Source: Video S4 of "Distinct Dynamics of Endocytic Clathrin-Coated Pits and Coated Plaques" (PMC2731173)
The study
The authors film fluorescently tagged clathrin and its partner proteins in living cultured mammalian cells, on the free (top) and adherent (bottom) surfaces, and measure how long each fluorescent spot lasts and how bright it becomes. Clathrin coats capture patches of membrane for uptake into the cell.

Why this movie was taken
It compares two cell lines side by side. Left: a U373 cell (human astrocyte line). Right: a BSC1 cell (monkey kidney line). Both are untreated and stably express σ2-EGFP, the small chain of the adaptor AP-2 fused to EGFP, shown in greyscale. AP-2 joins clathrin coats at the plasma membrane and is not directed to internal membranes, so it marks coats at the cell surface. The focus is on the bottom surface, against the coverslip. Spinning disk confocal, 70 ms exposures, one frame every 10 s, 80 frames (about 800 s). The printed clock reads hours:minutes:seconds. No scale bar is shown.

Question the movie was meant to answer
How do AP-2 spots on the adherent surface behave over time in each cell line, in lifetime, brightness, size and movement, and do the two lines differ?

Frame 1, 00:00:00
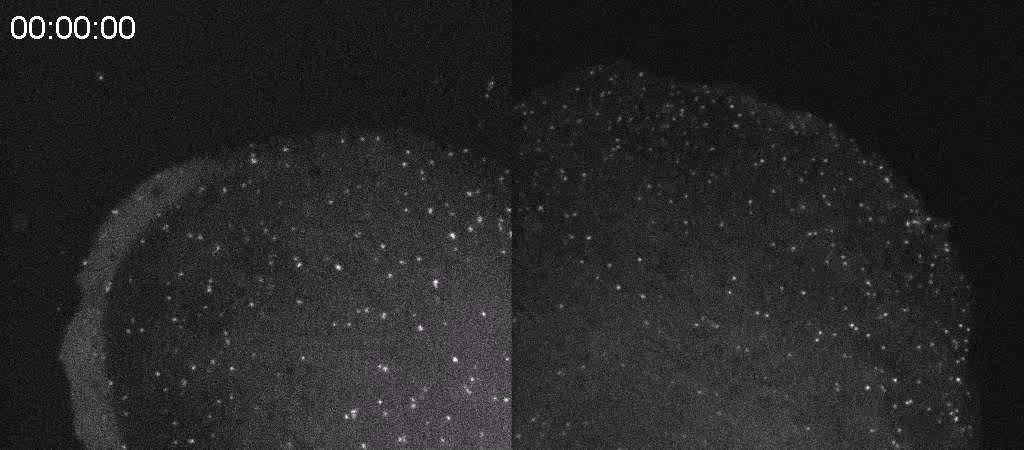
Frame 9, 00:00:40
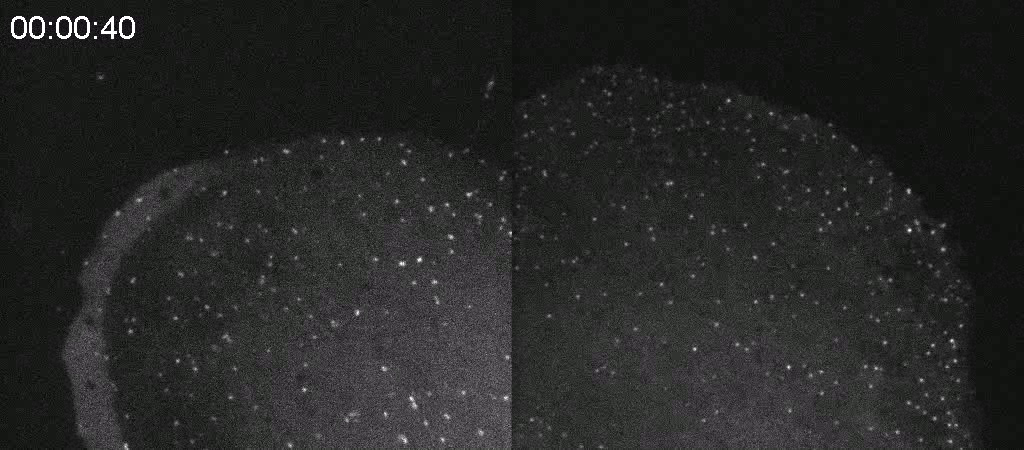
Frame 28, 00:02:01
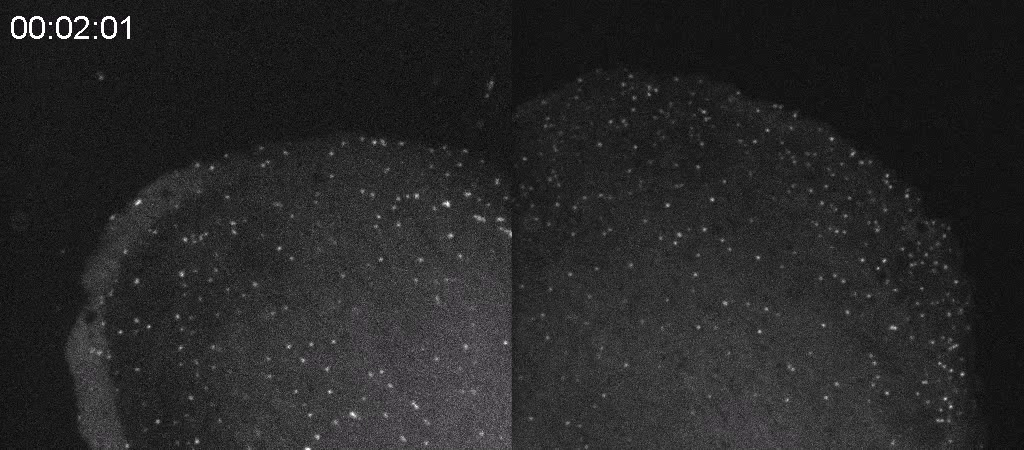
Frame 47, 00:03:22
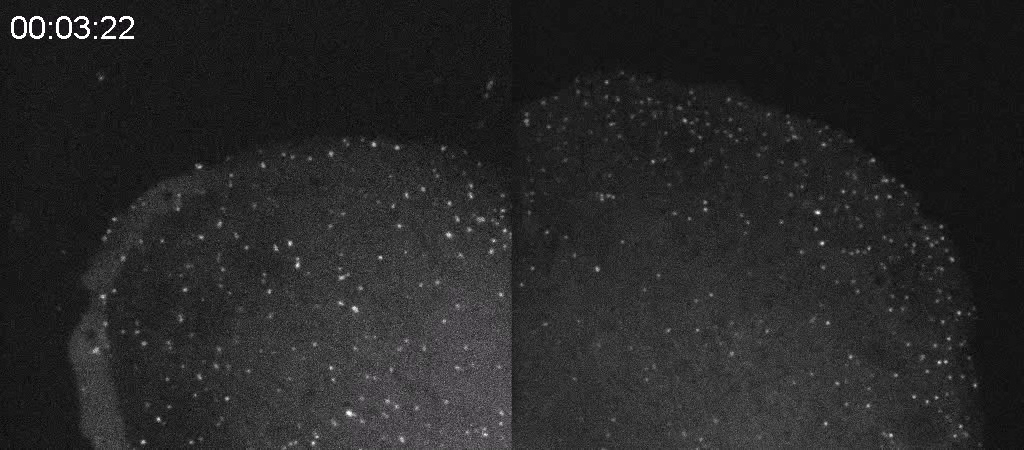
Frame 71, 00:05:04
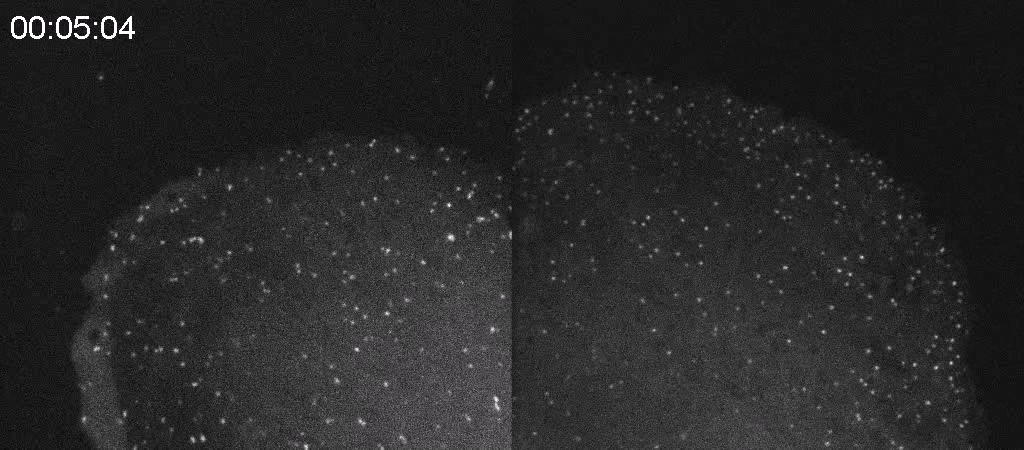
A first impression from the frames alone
A small group of coats keeps reforming at one fixed spot for about 9 minutes while the margin retreats towards it. Frames: two or three neighbouring AP-2 spots are present here at 0:00. A multi-member cluster occupies the same place at about 1:11-2:22, a tight row at about 4:13-5:24, a compact group at about 5:44-7:16, and one or two bright spots until about 9:28. Membership and brightness change between samples. This site is separate from the persistent pair of sites near the opposite margin. The nearby margin and voids move inward while the site stays nearly fixed. Known: endocytic hotspots exist in some cells. Inference: what is kept is a patch tied to the substrate or to a stable cortical structure, which nucleates one pit after another, rather than a patch carried with the retracting cortex. A plaque would be expected to keep one shape and a steadier signal.

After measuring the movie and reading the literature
One fixed patch keeps spawning coats
At one site in one human astrocyte-line cell, new clathrin-adaptor spots kept appearing for nearly ten minutes in a patch that stayed almost in place while the cell edge retreated towards it, although the number of spots is no higher than chance gives somewhere in a cell this crowded.

Two tests come first because they limit the claim. The number of coats at this site is not exceptional once the whole cell is searched, and what holds the patch, if anything, cannot be tested with one colour at 10 s.

The first reader saw a small group of AP-2 spots reforming at one place in the U373 cell while the margin came towards it. That is there, at one site in one cell. After removing duplicate frames, 80 time points show a patch that carries signal from the start to about 9:30 and then fades. Tracking gives 16 to 23 members depending on the linking radius. At 2.5 px, 14 of 16 last 30-120 s, as ordinary pits do here, and 14 starts were seen. No coat spans the period. But 2 of 16 last over 300 s and are among the brightest 7%, which is plaque-like, and one of these survives tight linking. The paper says plaques change shape, so the reader's argument that a plaque should stay constant does not hold.

Locally the site is unusual: 12 starts against about 4 expected. Yet randomised cells reach 12 or 13 somewhere, another place in this cell reaches 15, and the site ranks fourth in persistence. Re-use of sites is a property of the whole cell: 2.3-fold enrichment, against 1.4 in the BSC1 cell, one cell each, with broken tracks adding an unknown part.

The motion is the interesting part. The margin retreats about 30 px towards the site while debris moves at most 1 px. Coats inside and around the site drift inward at similar speed, about 0.25 px per frame. The window that best collects the site's spots moves at a quarter of this speed, and full flow speed is best in 1.3% of bootstraps. Against this, birth positions alone barely separate the two (8 against 6), the site was chosen for looking fixed, and elsewhere in the same region re-use favours the moving frame at long lags. So a stationary source is a possibility at this one site, not a rule.

The source paper describes hotspots on adherent surfaces, plotted for 3T3 cells with starts under 500 nm apart, and later work describes plaques as hubs where pits form. Fig. S2 could not be shown and Fig. S4 was not opened. I found no report of a hotspot's stillness against flow. This is a well-resolved further example of a known behaviour.

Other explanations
1. One plaque that splits, changes shape and sheds coats (about 0.25). For: two long bright tracks, row and ring forms at t=28-43, unbroken occupancy to about 9:30, and the paper says plaques change shape. Against: early members are ordinary in brightness and life and several px apart; signal dips to 2404 before rising to 7919.

2. Chance superposition in a dense field, noticed because it looked striking (about 0.17). For: scan-wide null maxima match the site's births and exceed its persistence. Against: pointwise P 6e-4; whole-cell birth clustering (Fano 1.6-1.8 against at most 1.5) and re-initiation enrichment, though broken tracks inflate both.

3. Display or stage artefact (0.03 or less). Duplicate frames removed; debris drifts at most 1 px.

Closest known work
Nearest, opened by passages: PMC2731173 (source). Same: sequential pits at one place on an adherent surface. Differs: 3T3 clathrin, unresolved starts under 500 nm, nothing found on position relative to flow.
Second, opened by passages: PMC5511353. Same: plaques as substrate-attached hubs where pits form and pinch off. Differs: evidence from super-resolution, dynamin inhibition and knockdown; no fixed-site-in-flow measurement in the passages read.
Not opened, abstract openings only: PMC10225744 and PMC6148028, flat lattices tied to integrin αvβ5, a possible anchor.
PMC13522860 (review): searched by keyword inside; one unrelated passage on endosomal coats.
A 2011 paper on hotspots organising clathrin-mediated endocytosis is recalled only; the search did not find it.
Left as new: one resolved multi-member example in U373 whose position hardly follows the local inward flow.

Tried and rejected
Single unbroken track: rejected at every linking radius, though the 320 s one survives tight linking. Stage drift: at most 1 px. Duplicate frames: removed. Scan-wide significance: not reached. A rule that U373 hotspots stay in the laboratory frame: not supported; left region 350-600 s, 1.06 fixed against 1.69 co-moving. Hotspots as specific to U373: not supported, since BSC1 also shows mild enrichment (1.4) and birth clustering. S6 value of 10.7: discarded as unreliable.

